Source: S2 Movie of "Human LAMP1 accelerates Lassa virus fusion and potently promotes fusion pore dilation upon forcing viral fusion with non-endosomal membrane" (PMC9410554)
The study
The authors follow single HIV-1-based particles carrying the Lassa virus glycoprotein (pseudoviruses) in live cells, and ask what human LAMP1, an intracellular receptor, does in fusion of virus and cell membranes.

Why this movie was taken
It is an example of one particle entering a chicken DF-1 fibroblast that expresses wild-type human LAMP1, by the ordinary endosomal route (neutral medium, no forced acid treatment). Red is mCherry, a content marker that is free inside mature particles. Green is YFP-Vpr, attached to the viral core and dimmed by acid; a particle with both looks yellow. The cell itself is not labelled. Single panel, maximum projection of 4 planes 1.5 µm apart, every 6 s. Clock in min:s, running from 35:00 to 46:54; part of the playback is slowed 4-fold, so use the clock. Scale bar 2 µm. A white arrow was added by the authors to point at the particle.

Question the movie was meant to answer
Do the green and red signals of this particle change over time, when, and how are the changes in the two colours related?

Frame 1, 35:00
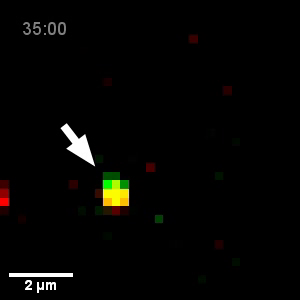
A single HIV-1-based particle, coated with Lassa virus glycoprotein, is being followed in a DF-1 fibroblast that makes human LAMP1. From other work, arenavirus particles are taken up into endosomes, where falling pH lets Lassa glycoprotein switch to LAMP1 and then refold to merge the viral and endosomal membranes. The two markers test different steps. YFP-Vpr stays with the core and dims if protons reach the particle's interior, recovering if that interior becomes neutral again. mCherry tolerates acid much better and is free inside the mature particle, so its loss would suggest a fusion pore wide enough to let protein escape into the cytosol. The order and spacing of these changes could therefore separate acidification, pore opening and pore enlargement.

At 35:00 the particle holds both markers strongly in one spot, so it has kept its mCherry and its interior is probably not strongly acidic. The slight offset between markers probably reflects movement between exposures or channel misalignment, since the virion is smaller than the optical blur. With the cell unlabelled, its compartment cannot be identified. A neighbour at the field's edge shows only mCherry; it may lack YFP-Vpr or have it quenched by acid.

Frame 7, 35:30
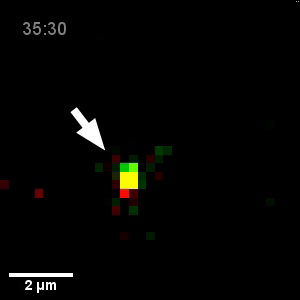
The particle stays intact and unfused over these 30 s: its core still carries bright YFP-Vpr and its mCherry is still held inside. Neither marker shows a sustained fall, only frame-to-frame flicker, so there is no sign yet of strong acidification of the virion interior or of a pore wide enough to release protein. A small pore cannot be excluded, because with YFP-Vpr already bright it might cause little change.

The particle shifts only about half a micrometre overall, in small steps. This would suit a virion in an endosome that is jiggling or loosely tethered, rather than one on a sustained motor-driven run, though the unlabelled cell leaves its compartment unproven. YFP-Vpr stays offset to the same side of mCherry as the particle moves, which now favours channel misalignment over motion between exposures. The mCherry-only neighbour is lost at the field's edge, so its disappearance cannot be read as fusion.

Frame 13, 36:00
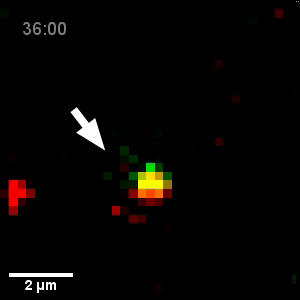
The particle still shows no sign of fusion: YFP-Vpr and mCherry both stay bright in the same spot through 36:00, with only flicker in brightness and apparent size. Its interior has probably not become strongly acidic, and mCherry has not escaped, although display saturation at the spot's centre could hide a modest change in either marker.

The two markers travel together, drifting about 0.7 µm in 30 s, mostly away from the mCherry-only neighbour. That is far slower on average than typical microtubule motor runs, so the particle is probably in a slowly moving or loosely held endosome, or in a cell region that is itself shifting. At 35:48 mCherry extends to the side usually favoured by YFP-Vpr, so the marker offset is not fixed, and motion between exposures or noise must add to any misalignment.

The mCherry-only neighbour is back at the field's edge by 35:36 and persists, which supports its earlier loss being movement out of view rather than content release.

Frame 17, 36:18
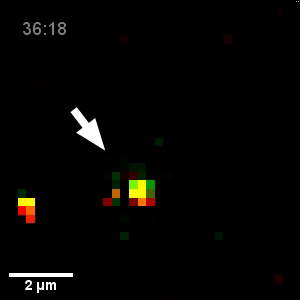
The neighbour, not the arrowed particle, shows the informative change: it begins to show YFP-Vpr while still holding mCherry. It carries only mCherry through 36:06, gains a weak YFP-Vpr signal at 36:12 and a strong one at 36:18. The simplest reading is that this virion had YFP-Vpr all along, quenched in an acidic interior, and that its interior is now returning toward neutral. That weakens the earlier idea that it lacked YFP-Vpr. A small fusion pore connecting it to the cytosol would do this before mCherry can escape, but a second YFP-Vpr particle arriving, or the endosome losing its acidity, is also possible. With only two frames, the signal must persist to count. The neighbour also moves about half a micrometre further into view, though its mCherry was already visible without YFP-Vpr.

The arrowed particle keeps both markers. Its mCherry looks scattered at 36:12 but is compact again by 36:18, so this is not content release.

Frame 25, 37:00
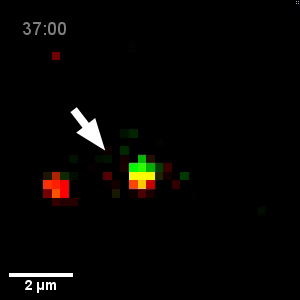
The neighbour's YFP-Vpr recovery lasts but does not hold steady. The core marker stays visible from 36:18 through 36:54, then falls to about half at 37:00 while mCherry remains strong. Retained mCherry argues against a wide pore. If the interior did become more neutral, it may now be acidifying again, for example through a small pore that closed or a swing in endosomal pH. One dim frame could equally be flicker or a shift in focus, and a signal this faint varies from frame to frame. YFP-Vpr travels with the neighbour's mCherry, which makes a chance overlap with a second particle less likely.

The neighbour moves about 1 µm toward the arrowed particle, mostly after 36:36, still too slowly on average for a sustained motor run. The arrowed particle shifts about half a micrometre or less and keeps both markers. Its signals spread out at 36:24 and again around 36:36–36:42 but are compact again by 36:54, so it shows neither sustained acid quenching nor content release.

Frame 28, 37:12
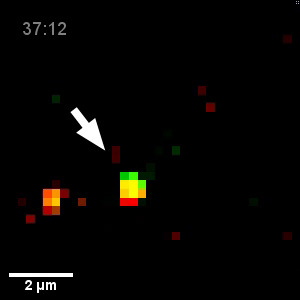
The neighbour's loss of YFP-Vpr was brief and partial. The core marker stays weak at 37:06, with one brighter patch, then returns clearly at 37:12 while mCherry remains in the spot. This weakens the idea at 37:00 that the virion interior was acidifying again. A dip of about 12 s in so faint a signal may be noise or a slight focus change, although a small pore flickering or a brief pH swing cannot be excluded. Either way, no pore has yet let the bulk of the mCherry escape.

The arrowed particle keeps both markers bright, so it shows neither quenching of its core nor content release. Both particles end about 0.4–0.5 µm away in roughly the same direction, but their individual steps differ: the neighbour overshoots and comes partway back. Probably a shared shift of the cell or stage adds to independent jiggling of each particle's compartment, so the net displacement need not mean motor transport.

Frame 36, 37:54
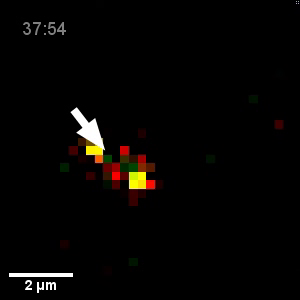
The arrowed virion may be starting to acidify inside while its membrane still holds protein. Its YFP-Vpr flickers but sits lower from 37:18 than before, roughly 40% down relative to mCherry compared with the first half-minute, while mCherry shows no matching fall. Partial quenching by protons entering from the endosome would fit. Display saturation and frame-to-frame noise make this tentative.

The neighbour's compartment appears to make a sudden run after only small back-and-forth steps through 37:48. At 37:54 its old position is empty and a compact spot with both markers sits beside the arrow tip, while the arrowed particle appears to stay within about 0.4 µm of its last place. If these identities are right, the neighbour moved about 1.7 µm in 6 s, or at least 0.3 µm/s, fast enough for motor-driven endosome transport. Because both spots carry both markers, a swap of the two particles cannot be strictly excluded.

The neighbour's YFP-Vpr stays detectable, which fits an interior that is not strongly acidic. Patchy mCherry lies between the particles at 37:54, but both spots retain mCherry and one frame cannot separate movement during imaging from leakage, so content release is not shown.

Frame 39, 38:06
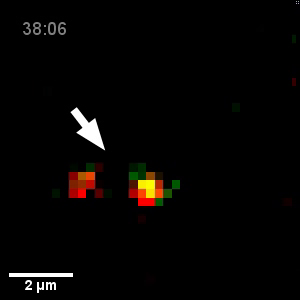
The steadier virion, probably the original target, shows a deeper dip in YFP-Vpr while its mCherry stays strong. Its core marker falls at 38:00 to well under half of its recent level and only partly returns at 38:06. That supports the possible acidification noted at 37:54, because mCherry in the same spot is unchanged, so simple defocus explains it poorly. The rebound means a lasting fall is still unproven.

The virion that probably ran in from the field's edge also has weak YFP-Vpr at 38:00 and 38:06, after a bright frame at 37:54. Re-acidification of its interior could explain this, but so could focus change during movement. Its mCherry is dim and patchy at 38:00 but stronger and more compact at 38:06, which argues against bulk escape through a fusion pore.

This mobile virion's compartment moves about 0.6–0.7 µm in each 6 s, slower than its jump at 37:54, so its motion is uneven, perhaps brief motor-driven steps between slower phases. Its weak YFP-Vpr matches the earlier neighbour, which makes a swap less likely but does not exclude it. The mCherry patches between the particles are gone by 38:00, leaving no evidence of content release.

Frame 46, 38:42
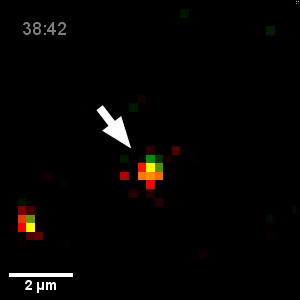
The arrowed virion is now partly dimmed in its core marker while its mCherry is held, so its interior is probably acidifying. Through 38:36 its YFP-Vpr runs at roughly half its early level relative to mCherry, and it is lower still at 38:42. It flickers, but no frame returns to the early brightness. Protons entering the virion through an intact membrane would do this. The retained mCherry shows no content release.

The endosome probably carrying the former neighbour makes back-and-forth excursions while the target stays nearly in place. The mobile virion hardly moves until 38:12, shifts about 1.2 µm by 38:18, reverses about 1.5 µm by 38:30, then goes another 1.2 µm by 38:36 before slowing. Net steps of about 0.2 µm/s with a reversal would suit opposing microtubule motors with pauses, though motors and tracks are unseen. Its YFP-Vpr is weak at 38:12, bright at 38:18, weak at 38:36 and bright in one point at 38:42. That weakens the re-acidification reading for this virion: focus and motion probably cause much of its flicker.

A transient mCherry patch lies between the particles at 38:30, but both keep compact mCherry afterwards, so it is not evidence of release. The authors' arrow now follows the steadier particle, supporting its identity as the original target.

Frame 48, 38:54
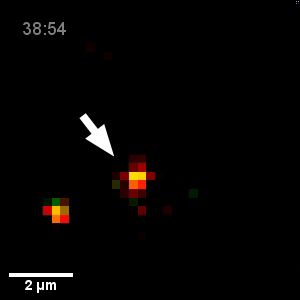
The arrowed virion's interior is probably acidifying further while its protein content stays inside. Its YFP-Vpr is low at both 38:48 and 38:54, at under a third of mCherry compared with near parity at the start. A bright centre remains, but the marker now fills little of the spot, so the dimming continues the decline of the last minute and is not one dim frame. The neighbour's YFP-Vpr does not fall in step, which argues against bleaching. Slight defocus may contribute, because mCherry is also somewhat weaker and has a dim fringe at 38:54, but it is still concentrated in the spot, so bulk escape through a pore is unlikely.

The two virions also converge. Their separation falls from about 4.2 to 2.8 µm in 12 s. The former neighbour contributes most of this, moving about 0.6 µm and then 0.5 µm toward the arrowed particle, roughly 0.1 µm/s. The arrowed particle takes two steps of about 0.4 µm, the second toward the neighbour. Their first steps point in different directions, so a shared shift of the cell cannot explain the approach. More likely they ride separate endosomes, perhaps moving on nearby tracks, though neither is visible.

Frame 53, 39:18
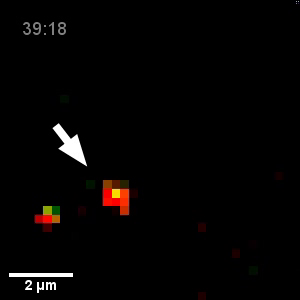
The arrowed virion is probably well into acidification, but it has not fused. Its YFP-Vpr now stays low in every frame from 39:00 to 39:18, about a fifth of mCherry, confined to a small bright centre. mCherry is broad and strong at 39:00, which simple defocus explains poorly. Partial quenching by protons entering the virion fits, and the steadiness of the low level makes chance flicker unlikely. The bright centre suggests that quenching is incomplete. mCherry varies, weaker at 39:06, but is not lost, which argues against bulk release through a pore.

The neighbour keeps both markers, with uneven YFP-Vpr that is higher relative to its mCherry than in the target, so bleaching shared by all particles is not the cause. Its separation from the target changes from 2.8 to 1.9, 3.1 and then 2.2 µm, so the approach was not steady. Both shift about 0.5 µm the same way in the last 6 s, suggesting shared cell or stage movement on top of separate endosome motion.

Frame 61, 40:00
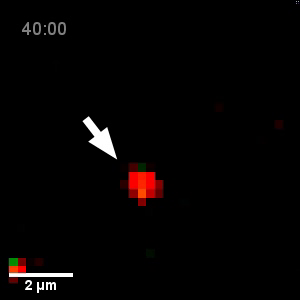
The arrowed virion's interior completes its probable acidification, with its membrane still closed to protein. The bright YFP-Vpr centre still present at 39:18 is gone by 39:24. Despite small rebounds around 39:30–39:42, the core marker falls to under a tenth of mCherry overall by 39:48–40:00, the end of a decline that has run for more than two minutes. Protons from the endosome lumen probably cross into the virion and quench YFP-Vpr, leaving some residual signal. Defocus or bleaching explains this less well: the target's mCherry stays strong, and the neighbour keeps bright YFP-Vpr from 39:24 to 39:36. Gradual loss of the core marker is not excluded; recovery would show that it is still there.

mCherry breaks into patches at 39:54 but is compact and bright again at 40:00, so it was not released through a fusion pore.

The neighbour separates from the target, from 2.2 to about 3.9 µm within 12 s. It then comes and goes at the field's edge: missing at 39:42, probably back at 39:48, missing again at 39:54 and about 4.7 µm away at 40:00. The two virions therefore probably occupy separate endosomes with different acidity.

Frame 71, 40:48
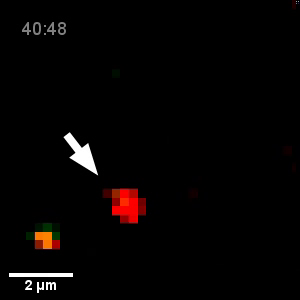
The arrowed virion remains in the probably acidified, unfused state. Its YFP-Vpr stays low relative to mCherry through 40:12, rises partly at 40:24 and 40:30, then is weak again at 40:36 and almost gone at 40:48. That rise is too brief to show the interior returning to neutral through a fusion pore. It does suggest that the core marker is still present and incompletely quenched, although noise or small pH swings could produce it too. mCherry shrinks or turns patchy at times, but is broad and strong at 40:48, so the protein content has not escaped.

The neighbour again keeps more YFP-Vpr relative to mCherry, though unevenly, which fits a less acidic interior and argues against general bleaching. Its compartment moves about 1 µm back toward the target in the first 6 s, then more slowly, closing the separation from 4.7 to 2.7 µm by 40:36. Both then shift about 0.7 µm in a similar direction, probably shared cell or stage movement, since their spacing barely changes.

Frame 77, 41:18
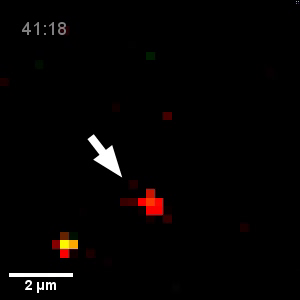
The arrowed virion remains in the probably acidified, unfused state. Its YFP-Vpr is weak relative to mCherry from 40:54 to 41:06, brightens in one small point at 41:12, and is weak again at 41:18. A fusion pore returning the interior to neutral should give a recovery that lasts, so this single-frame rise is not evidence of one. It may be flicker from core marker that is still present and incompletely quenched.

At 41:12 the virion's mCherry is dimmer and scattered, but it is compact and bright again by 41:18, which argues against complete escape into the cytosol. It covers less area from 41:06 than at 40:48. Focus or motion could explain that, and a small loss cannot be excluded.

The neighbour's YFP-Vpr varies but persists, again fitting a less acidic interior. Both virions drift about 0.6–0.8 µm in roughly the same direction, so part of this is probably shared cell or stage movement. Their separation grows only from 2.7 to 3.0 µm.

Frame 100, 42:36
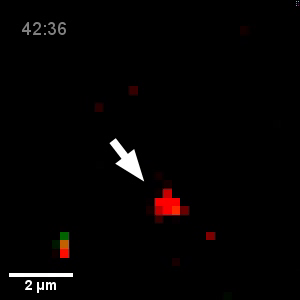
The arrowed virion stays acidified and unfused: its core marker remains quenched while its protein content stays inside. YFP-Vpr is barely detectable from 41:36 to 42:36, with only a faint point at 42:30, so the low state has now lasted about three minutes since 39:24. That persistence makes chance flicker an unlikely cause and fits an interior held at low pH by an acidic endosome. mCherry is scattered at 41:36 but broad and strong at 42:00 and still bright at 42:36. The smaller area noted at 41:18 was therefore not lasting loss. No recovery of YFP-Vpr yet signals a fusion pore to the neutral cytosol.

The neighbour's YFP-Vpr flickers, weak at 42:24 and clear again at 42:30, so its interior is probably still less acidic. Its compartment moves about 1.7 µm away between 42:00 and 42:18, then returns about 1.5 µm within 12 s, probably reversing motor-driven transport. The target shifts only about 0.5 µm, so shared cell movement cannot explain this.

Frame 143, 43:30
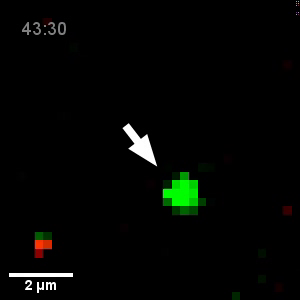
The arrowed virion now fuses, in two steps. Its interior first returns toward neutral: YFP-Vpr, still quenched at 42:48, appears at 42:54 and is strong by 43:00, with mCherry still present. The likely cause is a small fusion pore that lets the acidic interior equilibrate with the cytosol. mCherry is still there at 43:12, then is gone at 43:18 and stays absent at 43:30, so the pore has probably widened enough for protein to escape and be diluted in the cytosol. The delay is about 18–30 s, the time the pore probably stays too narrow for mCherry.

YFP-Vpr rises further by 43:24 and remains bright at 43:30, so the core was not lost, only quenched, which supports the acidification reading. Endosome neutralisation alone would not release mCherry, and defocus or bleaching would not spare the neighbour, which keeps its mCherry. Virion lysis is harder to exclude, but the stepwise order favours fusion. One particle cannot show how LAMP1 affects either step.

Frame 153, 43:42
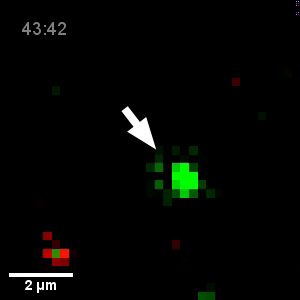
The arrowed virion stays in its post-fusion state: its YFP-Vpr remains bright through 43:42 and mCherry does not return, about 24 s after it was first missing. That persistence makes a focus lapse or flicker an unlikely cause of the mCherry loss and strengthens the case for release through an enlarged pore. A slight mCherry trace in one pixel at 43:36 is gone at 43:42, so it is no more than noise. Sustained YFP-Vpr also fits a core now exposed to near-neutral cytosol, although its release from the fusion site cannot be seen. The dim YFP-Vpr fringe is probably noise or motion; the bright centre remains, so core breakup is not shown.

The core shifts only about 0.4 µm, so fusion has not visibly set it moving freely. The neighbour keeps mCherry with weak, variable YFP-Vpr and remains unfused. A faint YFP-Vpr-only spot near the field's edge cannot yet be interpreted.

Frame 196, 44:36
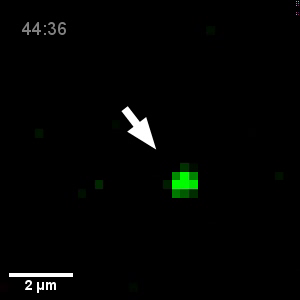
The fused virion stays in its post-fusion state, but its core marker begins to weaken. YFP-Vpr recovers from a fringed look at 43:48–44:00 to a large, bright spot at 44:06–44:24, so the fringe was not the core breaking up. At 44:30 and 44:36 its total signal is only about half of that. The spot is still bright at its centre, so this looks like less marker and not simply blur. In other pseudoviruses, fluorescent Vpr leaves the core over minutes after fusion, starting at once or after a delay (PMC4625717), so shedding is a plausible cause; two frames cannot separate it from a change in focus. mCherry has not come back about 78 s after it was first missing.

Lasting recovery of YFP-Vpr for about 1.5 min argues against a brief pH swing and fits a core in contact with near-neutral cytosol. The core wanders by up to about 0.5 µm but ends only about 0.1 µm from its start, so it is probably held near the fusion site or in crowded cytoplasm.

The neighbour's mCherry is nearly lost at 44:18, returns at 44:24 and is missing again at 44:36. Reversible loss, with no bright YFP-Vpr left behind, suggests a change of focus or position and not fusion. The faint YFP-Vpr-only spot near the field's edge fades too, and remains unidentified.

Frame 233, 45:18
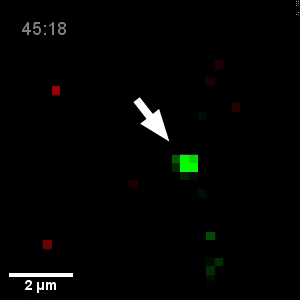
The fused virion's core is probably losing YFP-Vpr slowly, while no mCherry has returned about two minutes after it was first missing. The total YFP-Vpr signal slips from about half of its post-fusion peak to about a third between 44:36 and 45:18. The spot spreads at 45:00–45:12 and is compact and bright again at 45:18, but it now covers less area and its total is the lowest so far. Blur alone would not lower the total in this way. Shedding of Vpr from the core, known from other pseudoviruses after fusion (PMC4625717), fits best; movement out of the imaged planes or some bleaching could add to it. Renewed acid quenching is less likely for a core open to the cytosol. The core drifts about 0.6 µm in 42 s, still slowly, so it is probably hindered by crowded cytoplasm or held near the fusion site.

A spot with both markers appears at the field's edge at 45:12 and is gone by 45:18. It may be the neighbour passing through view, which would mean it still holds its mCherry, but one frame cannot confirm its identity. A dim YFP-Vpr-only signal, perhaps the unidentified spot noted earlier, moves inward from the edge between 45:00 and 45:18. It could be a particle lacking mCherry or a core that had already released it.

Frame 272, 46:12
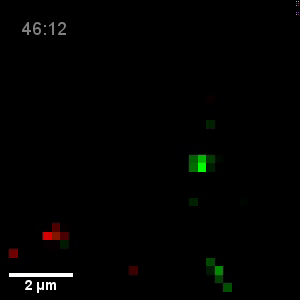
The fused virion's core keeps losing YFP-Vpr and still lacks mCherry, almost three minutes after the content was first missing, so its release looks permanent. The core marker falls to about a sixth of its post-fusion peak by 45:24, is weakest at 45:54–46:00, and partly recovers at 46:06–46:12 to less than a quarter of the peak. The partial rebound shows that focus or noise adds to the changes and that the core has not lost all its Vpr. The overall fall fits gradual Vpr shedding, which in other pseudoviruses takes minutes and is not caused by bleaching (PMC4625717); here bleaching or drift out of focus cannot be fully excluded. Renewed quenching is less likely for a core open to the cytosol. The core ends about 0.4 µm away, still moving slowly.

A particle with both markers returns near the field's edge around 45:30 and keeps its mCherry through 46:12, though its YFP-Vpr is then weak. It is probably the neighbour, still unfused, which supports the tentative sighting at 45:12. Its compartment moves about 1.5 µm between 46:00 and 46:12, probably by motor-driven transport. The dim YFP-Vpr-only signal persists nearby, but its history remains unknown.

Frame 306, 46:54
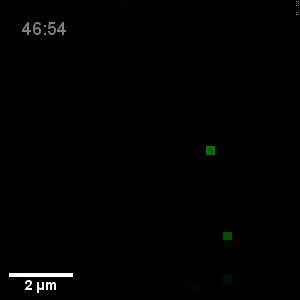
The fused virion's core ends with almost no YFP-Vpr and has never regained mCherry, about 3.5 min after the content was first missing, so content release appears permanent. YFP-Vpr is still bright in one point at 46:30, dim from 46:36, and at 46:54 only about 5% of its post-fusion peak is left. This completes a decline that began near 44:30. Shedding of Vpr from the exposed core is the likeliest cause, as in other fused pseudoviruses (PMC4625717), though focus loss or some bleaching cannot be excluded. Loss of this marker does not show that the capsid came apart. The core wanders up to about 1.1 µm and partly returns. Since mCherry was lost it has moved a net 2 µm or so, so it drifts slowly and is not fixed at the fusion site.

The probable neighbour holds mCherry through 46:48 with weak, variable YFP-Vpr, so it is probably still unfused. Its compartment makes reversing steps of 1–1.7 µm per 6 s, fitting motor transport. It is at the field's edge at 46:48 and gone at 46:54, so it probably left view; fusion should leave a bright core.

For the target, the sequence is thus probable gradual acidification from about 37:18, nearly complete by 39:48–40:00, YFP-Vpr recovery at 42:54–43:00, then mCherry loss by 43:18. This order suggests a small pore that later widened, but one particle cannot define LAMP1's role.

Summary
Lassa glycoprotein particles enter cells through endosomes. From other work, falling pH lets the glycoprotein switch to LAMP1 and refold to merge viral and endosomal membranes; human LAMP1 helps fusion at less acidic pH but is not absolutely required (PMC5750398, PMC8448326). The target virion starts at 35:00 with YFP-Vpr and mCherry both strong. YFP-Vpr then declines gradually relative to mCherry: clearly lower from about 37:18, roughly half by 38:06–38:36, a fifth by 39:00–39:18 and under a tenth by 39:48–40:00. mCherry varies without a lasting loss, so protons probably enter the virion while its membrane still holds protein. YFP-Vpr stays quenched through 42:48, reappears at 42:54 and is strong by 43:00, as expected if a small fusion pore connects the interior to near-neutral cytosol. mCherry is still present at 43:12 but gone at 43:18, probably because the pore widened enough for protein to escape. The core stays bright until 44:24, then loses YFP-Vpr to about half at 44:30 and about 5% by 46:54. This fits Vpr shedding from the exposed core, known from other fused pseudoviruses (PMC4625717), although focus may contribute. The core meanwhile drifts slowly, about 2 µm net. A neighbouring virion is more mobile. Its YFP-Vpr appears at 36:12–36:18, then becomes weak again after about 42:00, and it shows no content release.

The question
Yes, both signals change, in a linked order. YFP-Vpr falls first while mCherry stays (compare 35:00 with 38:06, 39:18 and 40:00). The fall takes about 2.5 min and is not a sharp switch. YFP-Vpr recovers at 42:54–43:00 with mCherry still present. mCherry is lost between 43:12 and 43:18, about 18–30 s after recovery begins, and YFP-Vpr stays bright without it (43:30) before fading over the next minutes. The order and timing of recovery and release are clear; the start of dimming is uncertain by tens of seconds because of flicker and display saturation. Bleaching does not explain the first dimming, because YFP-Vpr later comes back brighter than at the start. Two other movies of the study frame this one: in S1, recovery and mCherry loss occur within the same 6 s step, and in S3, YFP-Vpr recovers but mCherry is kept. The target here lies between them. The mechanism is answered only partly: acidification, a small pore, then enlargement fits best, but neither pH nor the pore is seen directly. One particle without a LAMP1-free comparison cannot show LAMP1's role.

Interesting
1. YFP-Vpr carries about 40% more total signal at 43:24–43:36 than in the first half-minute. The virion interior may already have been mildly acidic at the start. Low confidence, because display saturation and focus could contribute. Test: measure raw intensity, neutralise endosomes early in entry, and calibrate YFP-Vpr against pH.

2. The target waits about 3 min between near-complete quenching (39:48–40:00) and recovery (42:54). By the authors' times the wait is 3.4 min in S1 and 4.8 min in S3. Fusion may need a few minutes in a sufficiently acidic compartment, perhaps one reached late. Low confidence with three selected particles. Test: track many virions with endosome markers and a pH sensor, with and without human LAMP1, and relate dwell time to fusion.

3. After content release the core loses nearly all its YFP-Vpr within 3.5 min, whereas the S3 virion, which recovers YFP-Vpr but keeps mCherry, still has most of it about 7 min later. Vpr may leave only once the pore is wide, or once the core is exposed to the cytosol. Moderate confidence in the difference, low in its cause, with one particle each. Test: follow many cores in full volume with a second core label, and compare YFP-Vpr loss with and without mCherry release.

